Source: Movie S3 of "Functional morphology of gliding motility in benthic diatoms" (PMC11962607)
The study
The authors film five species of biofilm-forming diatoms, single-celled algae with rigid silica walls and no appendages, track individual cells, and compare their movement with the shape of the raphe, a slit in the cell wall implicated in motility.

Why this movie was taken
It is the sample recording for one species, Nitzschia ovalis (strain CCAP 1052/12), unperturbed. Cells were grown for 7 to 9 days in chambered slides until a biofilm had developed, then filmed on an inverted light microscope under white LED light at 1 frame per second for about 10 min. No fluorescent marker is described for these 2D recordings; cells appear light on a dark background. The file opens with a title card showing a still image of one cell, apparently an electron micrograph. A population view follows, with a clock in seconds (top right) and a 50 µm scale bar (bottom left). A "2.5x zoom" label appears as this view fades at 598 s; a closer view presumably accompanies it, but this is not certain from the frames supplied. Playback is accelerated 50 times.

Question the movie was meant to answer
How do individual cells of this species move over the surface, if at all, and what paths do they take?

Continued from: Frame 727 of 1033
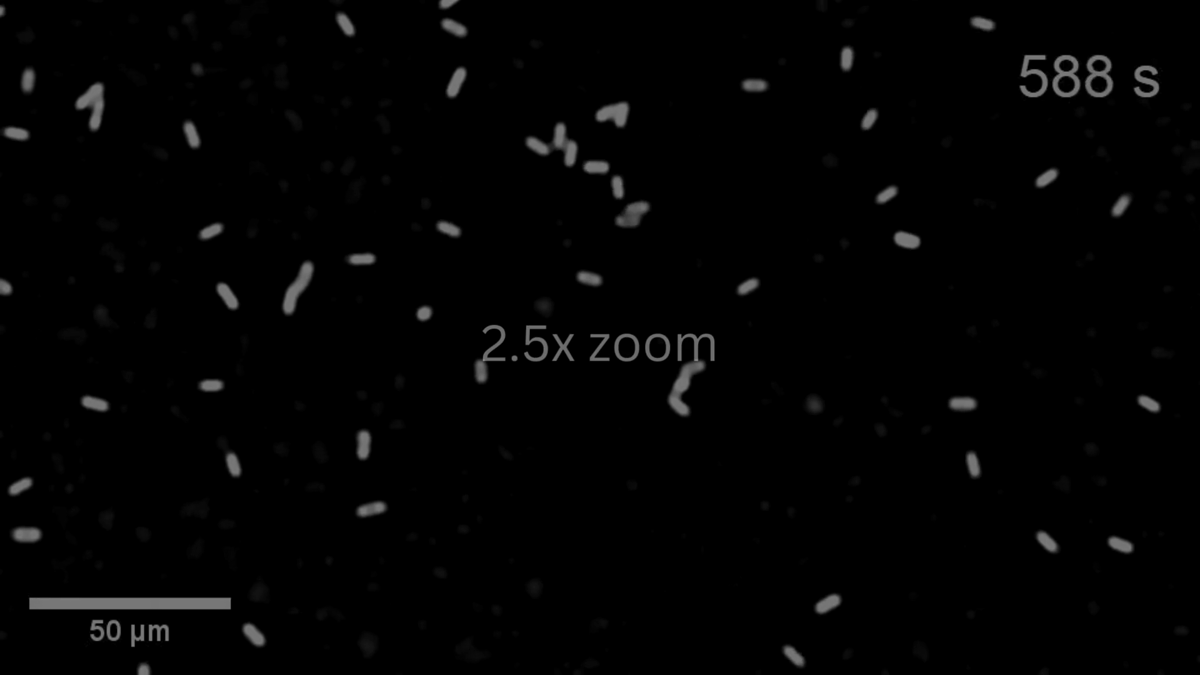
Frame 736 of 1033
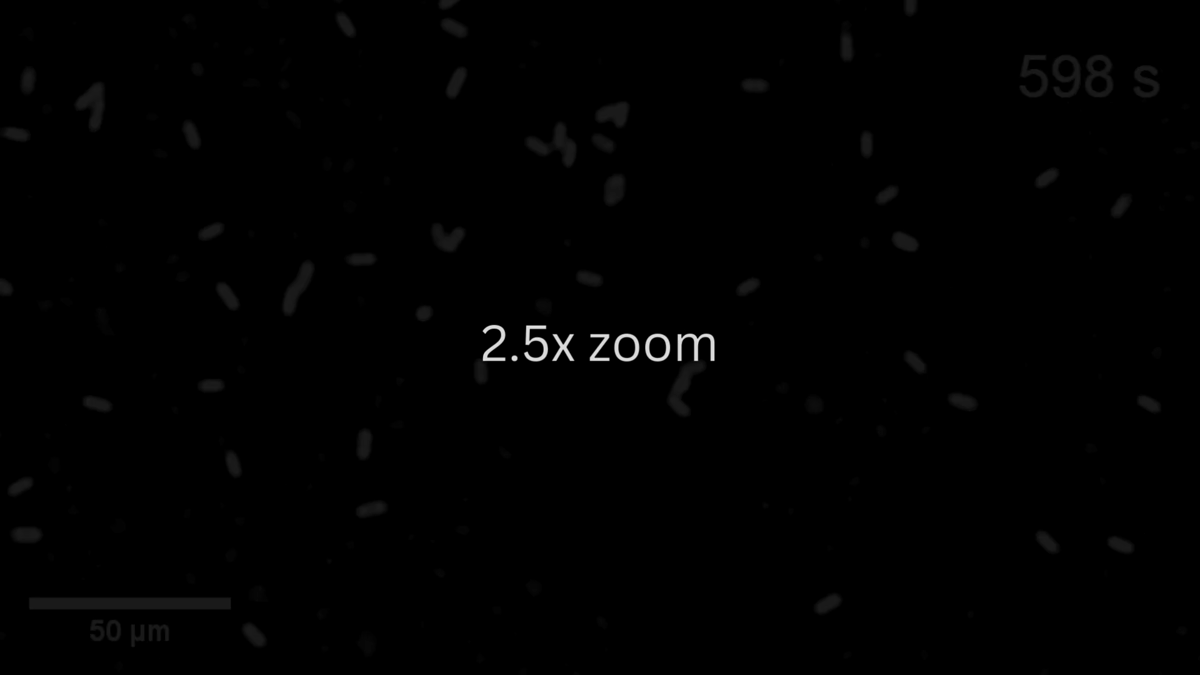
Fast-gliding *N. ovalis* cells continue to pass neighbours, and resting cells may yield. At the upper right, two cells approach at up to about 5 µm/s, touch by 594 s and are apart by 596 s, one above the other. They most likely slid past each other, since each would keep its heading; two recoils would require simultaneous reversals.

At the right, a cell slows from about 5 to 2 µm/s as it crosses a horizontal resting cell and leaves up-left. The resting cell ends tilted roughly 15–20° clockwise, presumably levered round while still adhered.

From the upper-middle group, a cell grazes the core without displacing it, then curves counterclockwise at 3–5 µm/s and meets a resting cell by 598 s. Just below that core, the overlapping pair gathers a third cell, and one leaves upward by 596 s; which one is unclear. The older lobed bodies hold until the population view fades, so resting and gliding coexist to the end.

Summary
*Nitzschia ovalis* cells glide inside rigid shells, with no appendages or shape change. In other raphid diatoms, actin and probably myosin pull on mucilage secreted through the raphe [PMC11420354]. Neither raphe nor motor is visible here, but movement roughly along each cell's long axis, in unrelated directions among still neighbours, fits that mechanism better than drift.

From the first seconds a minority glides, at about 1–2 µm/s and soon up to 4 µm/s. By 12 s one cell has backed away from a neighbour it ran into, and by 48 s another is retracing its own arc. From about 44 s onward, fast cells repeatedly run long arcs and complete circles. Slower cells shuttle back and forth along one arc, and at least one shuttler later speeds up into a fast loop. Clusters form and part, and resting cells are sometimes shoved or turned. Yet about 30 of some 50 positions occupied at 12 s stay occupied throughout. A closer view after the population recording follows one cell through about four and a half clockwise turns in under 4 min.

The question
The movie answers it well for this field. Most cells rest; at any moment roughly 5–12 of about 50 move faster than 0.5 µm/s. Fast movers travel at about 2.4–4 µm/s on curved paths, mostly with radii of about 20–50 µm, often closing into circles. A few turn as tightly as 6–9 µm and a few run almost straight. Both turning senses are about equally common, so no common heading or handedness appears. Reversals occur, especially in slow cells.

Frames 142–163 establish independent gliding, passing and a first reversal; 187–541 show arcs, circles and shuttling; 634 and 709 show retraced arcs; 721–736 show fast, gently curved runs. The close-up cell circles at about 2.4 µm/s on radii of about 16–22 µm, assuming the stated 2.5x zoom; its circle shifts sideways and it shows no clear reversal. Identities are uncertain where cells overlap, and the raphe's role isn't tested.

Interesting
1. Circling is the typical fast path, but radius varies several-fold and depends only weakly on speed. In *Craspedostauros australis*, tight turns occur on one raphe branch and gentler ones on both [PMC13056149]; a similar switch in contact could act here. Moderate confidence. Track curvature while imaging contact by interference reflection, then examine the same cells' raphes by electron microscopy.

2. Cells retrace one arc with the same tilt at each place, sometimes several times and without a collision. This suggests that raphe contact fixes the curve while the motor's direction switches. High confidence in retracing, moderate in cause. Image actin and myosin live through reversals, and apply a reversible actin inhibitor.

3. Visitors sometimes shift or pivot resting cells, yet leave others in place. Gliding could therefore rearrange a young biofilm, with adhesion deciding who yields. Moderate confidence, since the resting cell may move itself. Push resting cells with a calibrated micropipette and compare with mucilage labelling.

